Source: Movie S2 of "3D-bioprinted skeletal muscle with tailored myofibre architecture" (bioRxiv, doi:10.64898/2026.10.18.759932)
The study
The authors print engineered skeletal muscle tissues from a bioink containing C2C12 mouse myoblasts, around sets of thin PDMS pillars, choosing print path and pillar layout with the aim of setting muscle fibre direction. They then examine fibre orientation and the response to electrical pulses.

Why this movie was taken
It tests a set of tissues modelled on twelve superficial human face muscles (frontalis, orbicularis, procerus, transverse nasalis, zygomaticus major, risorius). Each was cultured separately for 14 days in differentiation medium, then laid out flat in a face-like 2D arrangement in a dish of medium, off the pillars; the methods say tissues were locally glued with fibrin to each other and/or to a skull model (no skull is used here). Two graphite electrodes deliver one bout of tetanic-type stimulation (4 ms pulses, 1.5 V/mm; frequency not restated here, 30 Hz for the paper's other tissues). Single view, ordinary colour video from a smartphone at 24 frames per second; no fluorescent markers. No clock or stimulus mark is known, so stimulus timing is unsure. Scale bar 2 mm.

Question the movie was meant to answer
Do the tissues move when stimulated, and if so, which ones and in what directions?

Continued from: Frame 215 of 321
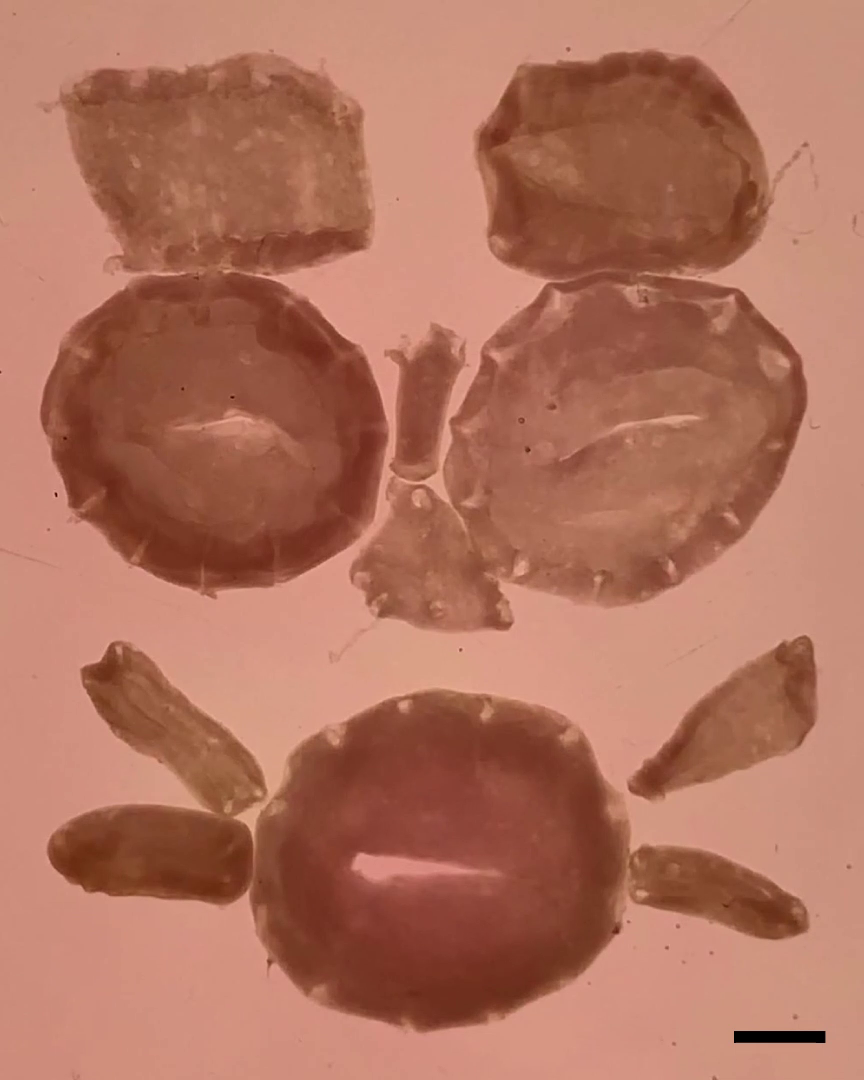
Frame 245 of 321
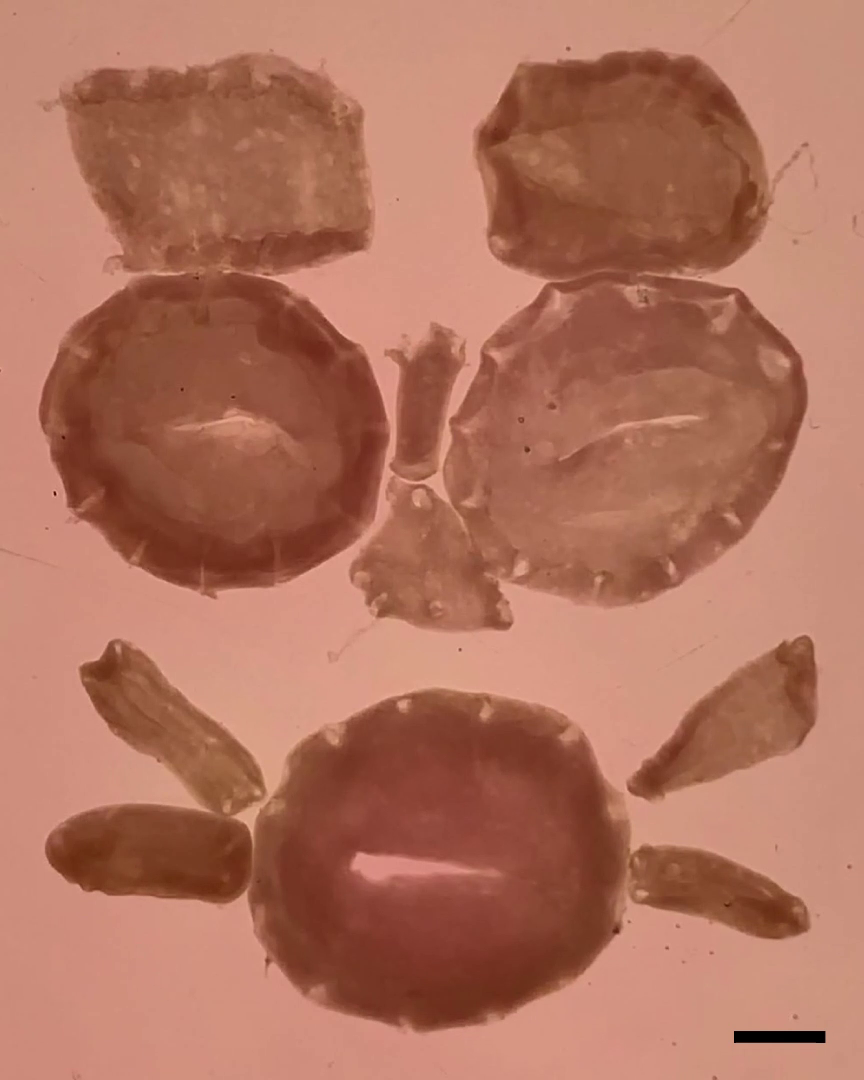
The muscles keep most of their shortening about 5.2 s after onset by the playback clock, but the slight easing continues, which makes it more likely to be real. Opposite the scale bar, the mouth ring's margin moves outward, widening the ring by about 0.5%, and the left-hand eye ring widens by a similar amount as its slit reopens a little. The risorius on that side shifts its tip outward by about 1% of its length; its inner end moves half as far with the mouth margin, so about half of this is carriage, supporting adhesion there, and half its own re-lengthening.

The easing is not confined to that side. The inner edge of the scale-bar-side frontalis regains about 0.7%, and both zygomaticus muscles and the scale-bar-side risorius about 0.3 to 0.5%. The procerus, nasalis and left-hand frontalis barely change.

Such slow, partial recoil suggests that active force is slipping while pulses continue, perhaps because fatigue reduces calcium release or cross-bridge force. Stimulation ending should relax all the tissues more quickly and together, although very slow matrix recoil still cannot be excluded.

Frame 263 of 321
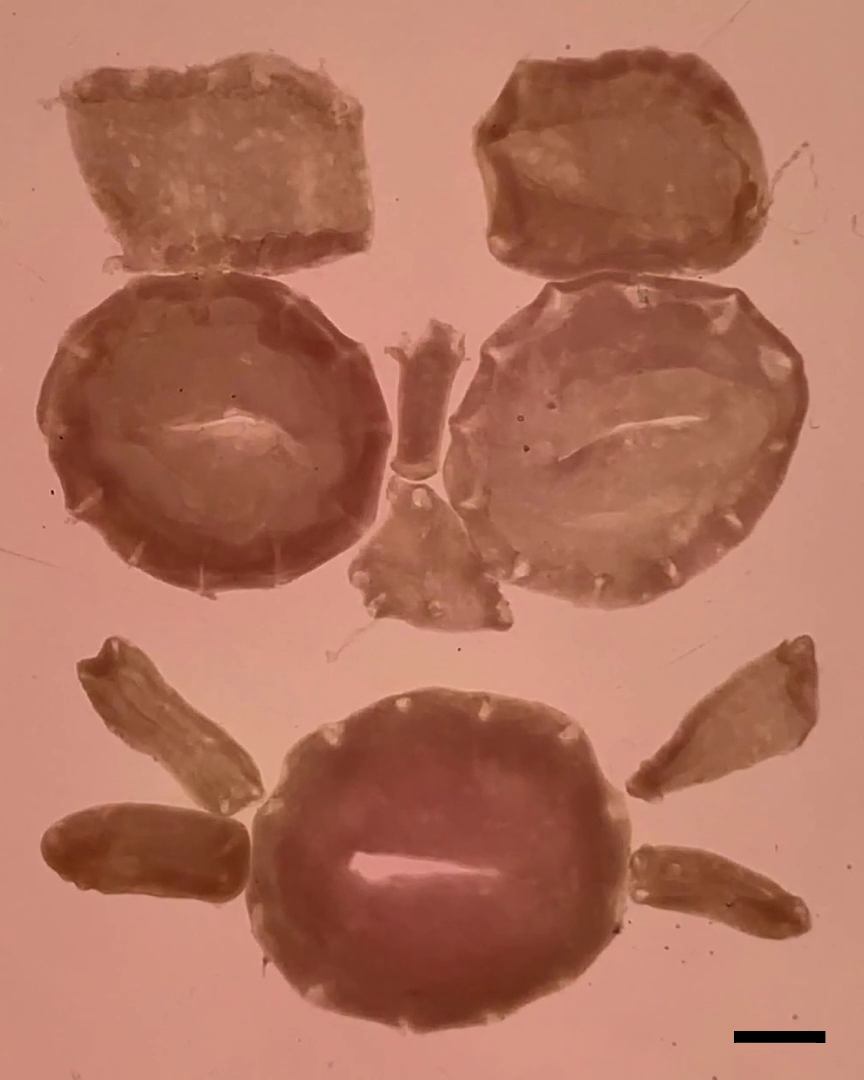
The muscles appear to begin relaxing together, about 5.9 s after contraction began by the playback clock. For most of this 750 ms they only continue their slow easing. Then, mainly in the last 125 ms, release starts across the face: over the whole interval the procerus lengthens by about 2%, both zygomaticus muscles and the risorius opposite the scale bar by about 1%, and the scale-bar-side risorius by about 0.6%. The left-hand eye ring widens by about 1% and the mouth ring by nearly 1%, while the mouth slit begins to reopen. The frontalis sheets join in, regaining 1 to 2% of their height at several edges, and the nasalis base widens by about 1%.

This abrupt, shared release differs from the earlier slow easing and suggests that pulses have just stopped. The sarcoplasmic reticulum is probably reclaiming calcium, so cross-bridges detach and compressed matrix springs back. The tissues would then have kept most of their shortening until stimulation ended, with little fatigue. Sudden force loss during stimulation is less likely; continued re-lengthening would strengthen this reading.

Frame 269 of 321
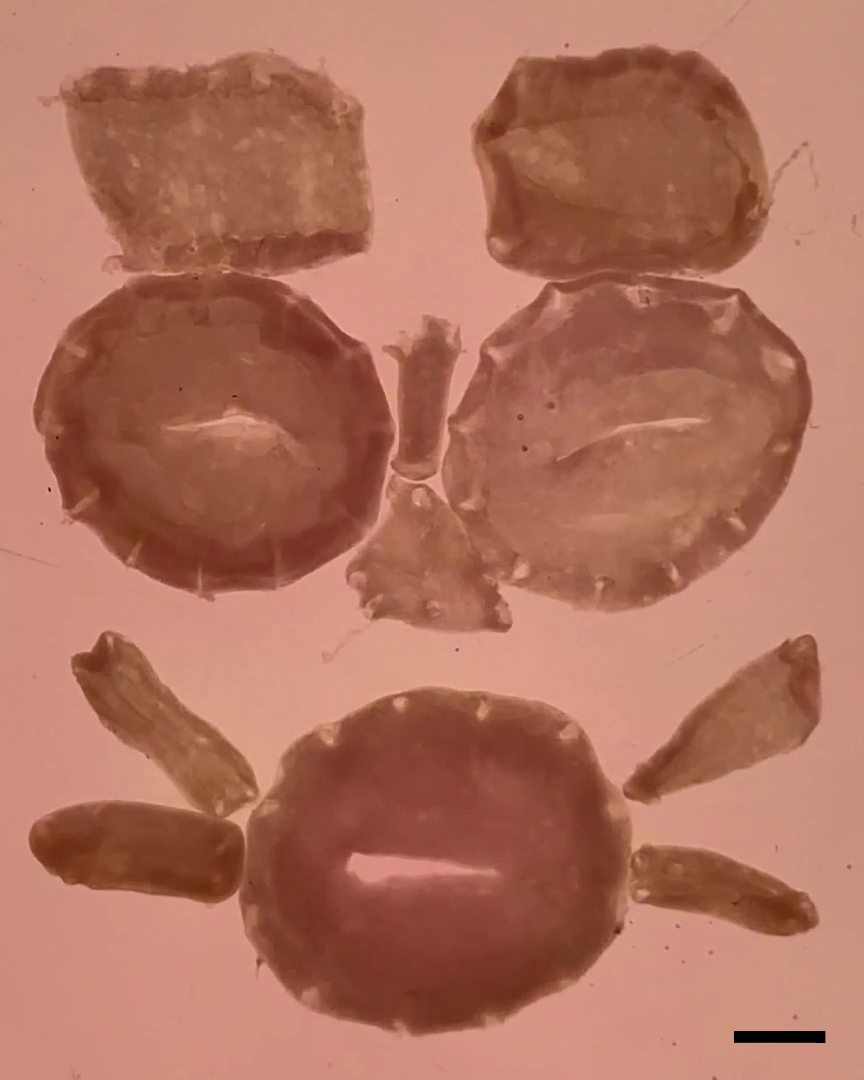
The relaxation is now clear and shared across tissues, which strengthens the view that the pulses have stopped. Over 250 ms of playback both risorius muscles and both zygomaticus muscles regain about 2 to 3% of their length, and so does the procerus as it swings back toward upright; the chinward bend of the scale-bar-side risorius begins to ease. The mouth ring widens by about 2% and the eye rings by about 1 to 1.5%. The inner edge of the scale-bar-side frontalis and the nasalis base regain about 2%, the left-hand frontalis only about 0.5%. The mouth slit and left-hand eye slit reopen noticeably, as relaxing ring fibres let their lips part.

The sarcoplasmic reticulum is probably clearing calcium, so troponin–tropomyosin again blocks actin and cross-bridges detach. With no antagonist muscles, the compressed matrix must supply the re-lengthening, slowed by its own viscosity and the medium. The similar, prompt rebound of so many separate pieces shows that much of their shortening was actively held.

Opposite the scale bar, the widening mouth ring carries the risorius's inner end outward, again supporting adhesion.

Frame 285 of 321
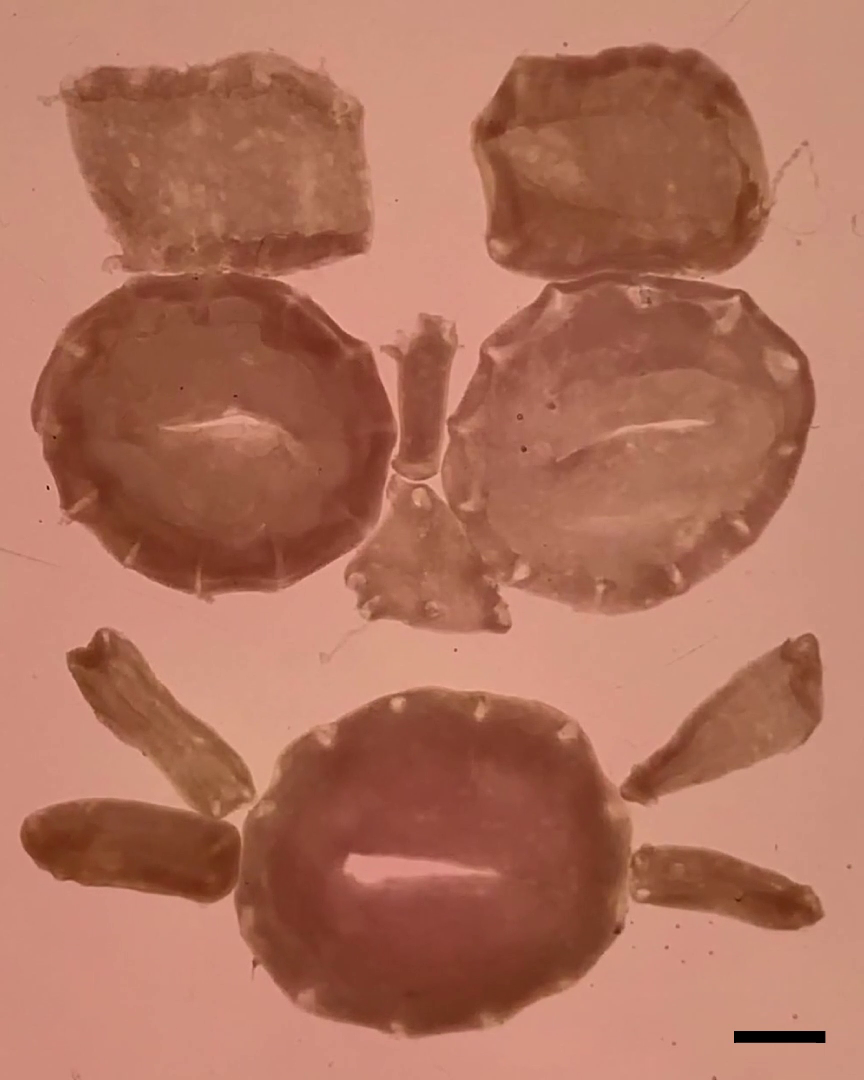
The muscles keep re-lengthening, but more slowly, so the fast phase of relaxation has passed. By now calcium has probably been pumped back and most cross-bridges have detached. What remains would be viscoelastic recoil: compressed matrix unloads, fluid re-enters the tissue and the restoring force dwindles. A few slowly detaching cross-bridges could also contribute.

Over 670 ms of playback, the risorius opposite the scale bar and its counterpart regain about 2%, as do both zygomaticus muscles; the scale-bar-side risorius continues to swing back from its chinward bend. The procerus regains about 1%, and the mouth and eye rings widen by about 1 to 1.5%. Opposite the scale bar, the mouth margin again carries the risorius's inner end outward. The scale-bar-side zygomaticus extends at both ends, its inner end sliding toward the mouth, as expected if it lies free.

The slits reopen a little further. The inner edge of the scale-bar-side frontalis regains about 1.5%, but the left-hand sheet less than 1%, so it recovers least. No twitch interrupts the recoil, which supports the end of stimulation.

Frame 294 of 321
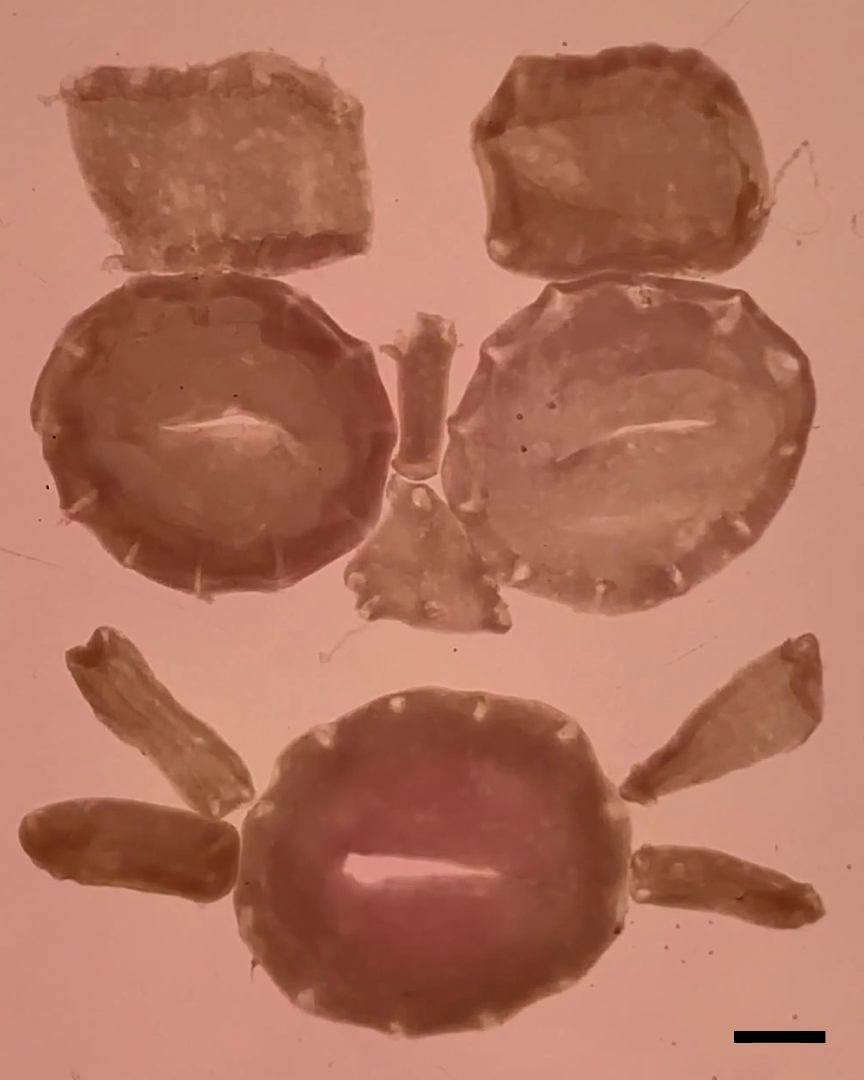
The muscles are now in the slow tail of relaxation. Over 375 ms of playback the risorius, zygomaticus and procerus muscles each lengthen by only about 0.3 to 0.5%, and the rings and frontalis sheets by a similar amount or less. The risorius opposite the scale bar moves outward at both ends, so part of its creep is still carriage by the mouth margin.

Such slow motion probably reflects viscoelastic recoil, as the remaining elastic stress pushes against fluid flow, matrix viscosity and drag from the dish, rather than ongoing calcium removal. Recovery is uneven. Both risorius muscles, both zygomaticus muscles and the procerus have regained about two-thirds of their shortening and the mouth ring about three-quarters of its narrowing. The inner edge of the scale-bar-side frontalis has regained just over half, and the outer edge of the left-hand frontalis only about 40%. The mouth slit has nearly its resting opening back, but the scale-bar-side eye slit only about half.

The deficit could recover over further seconds, or adhesion and matrix rearrangement could hold it. No renewed shortening appears, so the tissues show no sign of further effective pulses.

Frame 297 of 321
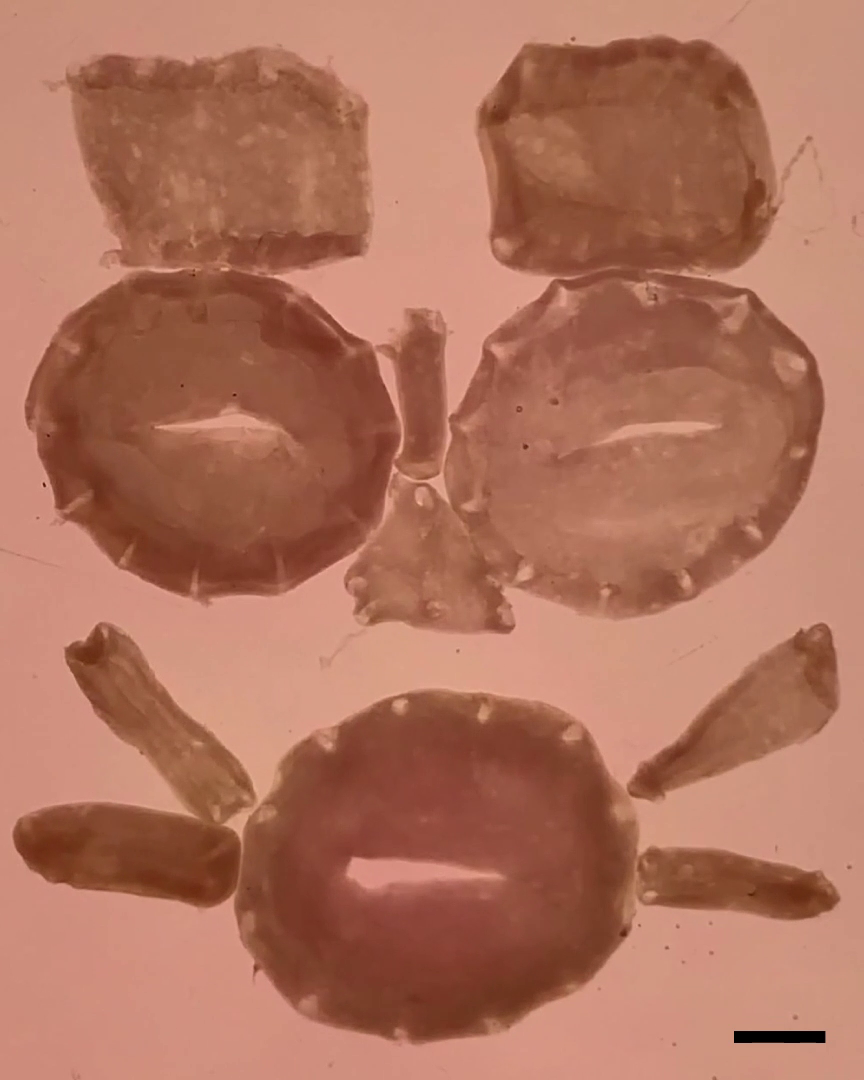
The muscles did not relax this fast: the movie returns here to its opening still. Every outline, speck of debris and even the fine image texture matches the resting picture shown before contraction, whereas tissues and floating debris had shifted in the meantime. Apparent gains are therefore not recovery: the scale-bar-side zygomaticus seems to lengthen by about 4%, both risorius muscles by about 3%, the rings to widen by about 1.5 to 2.5%, and the inner edge of the scale-bar-side frontalis to rise by more than 5%.

The biology agrees. Passive recoil had been creeping by less than 1% and should keep slowing, and a sudden loss of adhesion would not free so many separate pieces together.

The size of the step is still informative, because it shows what each tissue had not regained when live recording ended. The scale-bar-side frontalis and the zygomaticus on the same side kept the largest deficits; the mouth ring kept one of the smallest. Whether the tissues later recovered fully cannot be known from this movie.

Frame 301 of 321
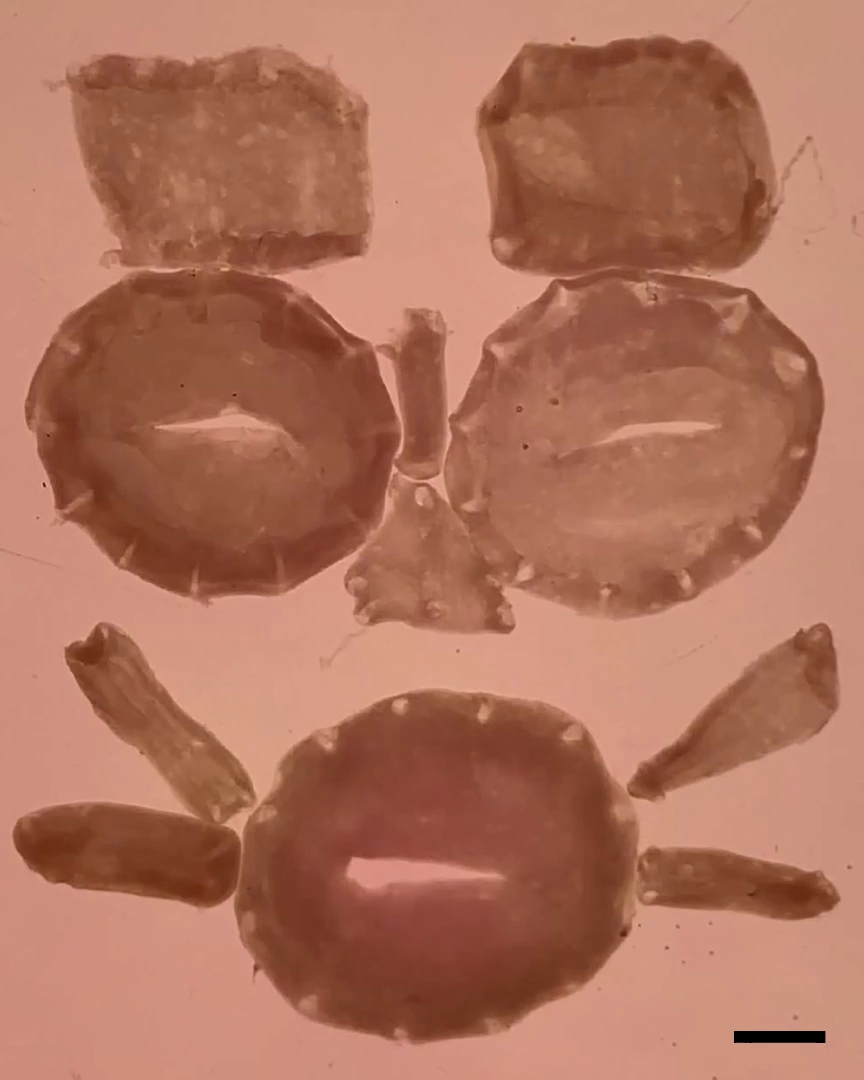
The tissues give no new information here: the opening still is being held again, with every tip, ring margin, frontalis edge and slit identical to the picture before contraction. The absence of motion is that of a repeated image, so it says nothing about how fast the matrix settles or whether the myotubes are quiet.

As a picture of the unstimulated state it remains useful. Here cytosolic calcium is probably low and few cross-bridges are cycling, so passive matrix and cell tension set each outline: slits open, cheek straps straight and the procerus upright. The live record itself ended with the muscles still partly shortened, the scale-bar-side risorius still slightly bent and the procerus still tilted.

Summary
These tissues contain myotubes fused from C2C12 cells. A field pulse depolarises their membranes, calcium is released and myosin pulls on actin; repeated pulses fuse the twitches into a tetanus. With no pillars, each tissue shortens mainly against its own matrix.

The opening, up to about 4.9 s, is a single held still, so quiet before stimulation was not observed. From about 5.0 s nearly all the tissues contract together, fast for about 0.3 s, then more slowly to a peak near 7 to 8.5 s. Several then ease slightly, perhaps through early fatigue. At about 10.9 s they re-lengthen together, quickly then slowly, probably because pulses stopped, calcium was pumped back and compressed matrix recoiled.

By 12.2 s recovery was incomplete. At about 12.3 s the movie returns to its opening still, so full recovery was not seen. Times are playback times: only about eight new images arrive per second, so the footage may be slowed, perhaps threefold.

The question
Yes, all the tissues respond. Comparing rest with frame 185, the risorius, zygomaticus and procerus shorten by about 8 to 12%. Cheek muscles draw their outer tips toward the mouth; the procerus draws its upper end down, tilting toward the scale-bar-side eye. The frontalis upper edges descend, by nearly 13% of sheet height at the inner edge of the scale-bar-side sheet and about 3 to 7% elsewhere. The nasalis narrows at its base by about 9%. The rings narrow by about 5 to 8%, and their slits lose area: roughly a third at the mouth and half or more at the eyes, without closing.

The movie answers clearly that tissues move and in which directions (frames 121–136, 185, 263–269). It answers only partly whether pulses caused this, since no stimulus mark or live pre-stimulus period is shown, and whether each piece acts alone, since both risorius inner ends follow the mouth ring.

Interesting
1. The left-hand eye ring narrows by about 8% across the face but only 3.5% in height, whereas the other eye ring shrinks more evenly. Fibres may run mostly along the slit on that side, or neighbours may restrain height. Measurement fairly sure, cause unsure. Test: stain α-actinin for fibre direction, and stimulate isolated rings with the field rotated.

2. The scale-bar-side risorius swings and bows chinward by about 9 degrees while shortening and partly straightens on release; its counterpart turns only about 3 degrees. One edge may hold more or better-aligned myotubes, or stick less to the dish. The bend is clear, the cause a guess. Test: section and stain both edges, and repeat with the piece flipped over.

3. When live recording ends, about 1.3 s of playback after release, the cheek muscles and procerus have regained about two-thirds of their shortening, but the frontalis edges only about 40 to 65%. Matrix viscosity, fluid flow or adhesion probably sets this pace, with slow calcium clearance as an alternative. The shortfall is sure, its real speed is not. Test: image calcium with length through full recovery, with a known clock, and compare passive recoil under a myosin inhibitor.

